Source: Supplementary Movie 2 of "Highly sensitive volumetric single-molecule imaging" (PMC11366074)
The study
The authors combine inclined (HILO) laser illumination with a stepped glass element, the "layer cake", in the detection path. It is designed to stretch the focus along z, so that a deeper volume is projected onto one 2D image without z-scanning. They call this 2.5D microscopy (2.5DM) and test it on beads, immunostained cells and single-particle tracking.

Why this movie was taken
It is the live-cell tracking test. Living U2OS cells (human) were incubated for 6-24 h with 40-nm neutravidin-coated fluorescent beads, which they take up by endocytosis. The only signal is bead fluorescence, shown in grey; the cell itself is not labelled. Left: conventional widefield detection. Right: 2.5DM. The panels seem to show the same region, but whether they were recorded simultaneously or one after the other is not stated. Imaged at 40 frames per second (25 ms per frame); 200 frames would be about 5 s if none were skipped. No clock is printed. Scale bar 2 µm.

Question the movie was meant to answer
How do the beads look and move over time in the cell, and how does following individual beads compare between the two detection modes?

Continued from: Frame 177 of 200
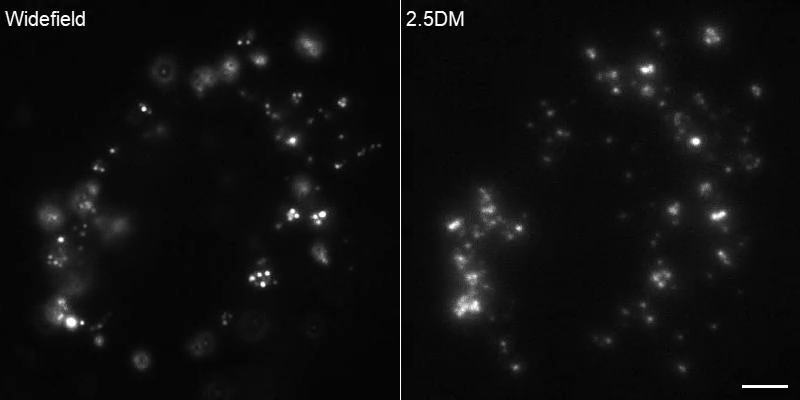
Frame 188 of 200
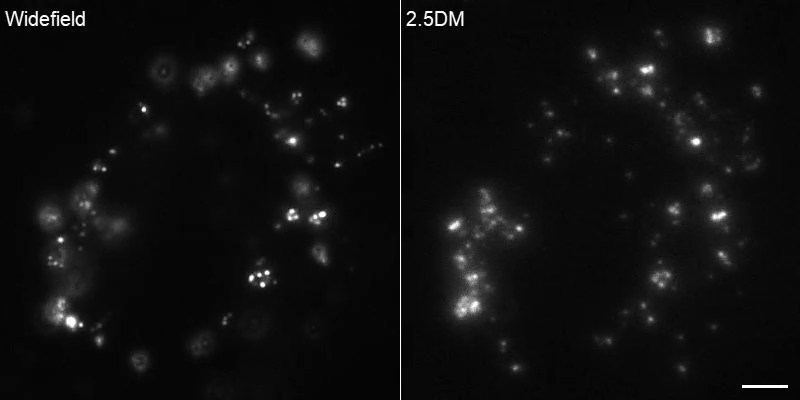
The carriers stay confined for another 0.3 s, and the faint spot beside the bright lower-left one now moves around its neighbour rather than away from it. In widefield it shifts gradually by about 0.15 µm along the side of the bright spot, while the gap between them stays close to 0.45 µm. Movement at a nearly fixed distance fits a bead or small organelle held by a short link, or sliding along the edge of a shared compartment. It does not fit continued outward transport, which weakens the motor-tug reading of the last widening.

The carrier next to this cluster blurs briefly, then regains a compact core by mid-interval, so its beads still wander rather than having dispersed. On the upper rim, a carrier loses its core over the last 0.1 s or so and becomes hazy in place. Right of the presumed nucleus, the bright pair's right-hand group closes into a diagonal bar again. After about 4.7 s, there is still no directed run.

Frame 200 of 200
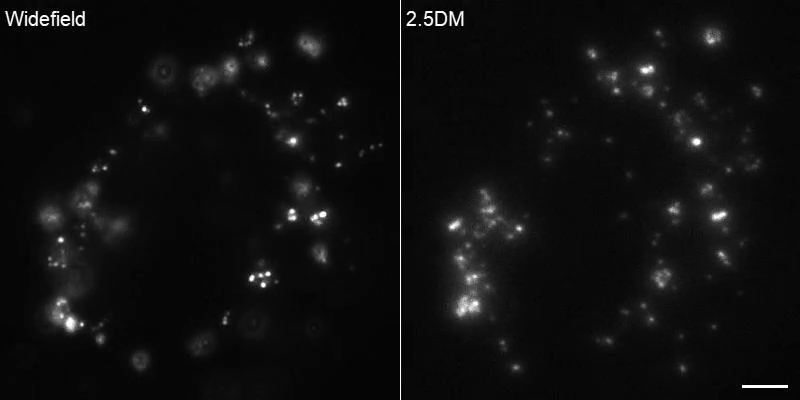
The carriers end the movie mostly as they began it: confined, with their contents still shifting. Beside the lower-left cluster, the faint spot circles its bright neighbour a little farther for about 0.1 s, then swings back by about 0.13 µm over the last 0.1-0.15 s in widefield, while the bright spot lengthens across the line joining them. That again fits a loose tether or shared pocket. Left of the presumed nucleus, the bar of beads flattens and then dims slightly. On the upper rim, the hazy carrier that had lost its core partly regains it, while the one at the upper right edge stays diffuse.

Across about 5 s, no carrier made a long directed run, so most are probably held by tethers or crowding. The clearest exception is the outermost bead at the far right, which keeps the ground it gained in one short outward step. Rarer or slower transport could be missed in so short a movie.

2.5DM shows fewer haloes than widefield, which should help follow carriers in depth. The lower-right group, sharp as separate spots in widefield, is less clearly resolved in 2.5DM. Neither view shows whether beads share one organelle.

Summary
A living U2OS cell holds beads that it took up by endocytosis. After 6-24 h they are probably mostly in late endosomes or lysosomes, which other work shows are moved by motors (PMC3908945) and held near the nucleus by ER contacts, with a more mobile population at the periphery (PMC4930482, PMC8316374). In about 5 s, assuming no skipped frames, these carriers stayed around the presumed nucleus: spots followed for a second or more ended a median of about 0.1 µm from where they began, and none moved more than about 0.3 µm in half a second. Their contents, or tightly packed neighbours, kept rearranging: the lower-left cluster reshuffled throughout, its faint neighbour moved back and forth, and several bead patterns recurred at 2.5-4.2 s.

Not everything reversed. An upper-left carrier defocused between about 1.4 and 2.5 s and stayed so, the carrier beside the lower-left cluster became compact after 3.1 s and only partly faded again, and the outermost bead at the far right moved about 0.3 µm outward at 3.4-4 s and stayed there. Slow or brief net movement therefore coexists with confinement.

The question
The movie answers it partly. Beads appear singly and in groups, and mostly jiggle within well under 1 µm without long-range transport (frames 1, 67, 111, 143 and 200). Widefield shows sharp spots near focus, but haloes and rings elsewhere; the upper-left ring makes that carrier's beads hard to locate. In 2.5DM there are fewer haloes, and the same simple linking of spots gave about 1.2 to 1.6 times as many traces lasting at least 150 of 200 frames, whatever the detection threshold. That supports easier following across depth, with limits: the sharpest spots are somewhat broader in 2.5DM, and the lower-right group is separate spots in widefield but poorly resolved there. Several groups lie 0.5-1 µm apart between the panels, so the recordings were probably not simultaneous and single beads cannot be compared one to one. Without known depths, the movie cannot show which mode is more accurate, and projection hides depth.

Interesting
1. Held groups with moving contents: the lower-right group keeps its place while two of its beads close from about 0.6 to 0.3 µm by frame 101 and stay close. Beads may share one large lysosome, or small organelles may be packed together. Motion is clear, cause uncertain. A LAMP1 or membrane label would separate these; depolymerising microtubules or actin would test what anchors the group.

2. A loose link: the faint spot moved around its bright neighbour at about 0.45 µm (frames 177-193), then swung back. Over the whole movie their gap ranged from about 0.3 to 0.65 µm, so a rigid short link is unlikely; a slack tether, a contact site or one shared compartment would fit. Confidence is low, from one pair. Two-colour membrane imaging and tracking many pairs would test it.

3. Lasting shifts: the upper-left ring widens from about 0.18 to 0.30 µm in radius between frames 57 and 101, gains a central dot near frame 88, and drifts about 0.3 µm toward the nucleus over the movie, suggesting axial movement over about a second. The far-right bead steps outward at about 0.6 µm/s (frames 138-160), then parks. Confidence is good that both happened, low that a motor caused either. Calibrated 3D tracking for minutes, with a fixed-cell control and nocodazole, would separate drift, diffusion and transport.

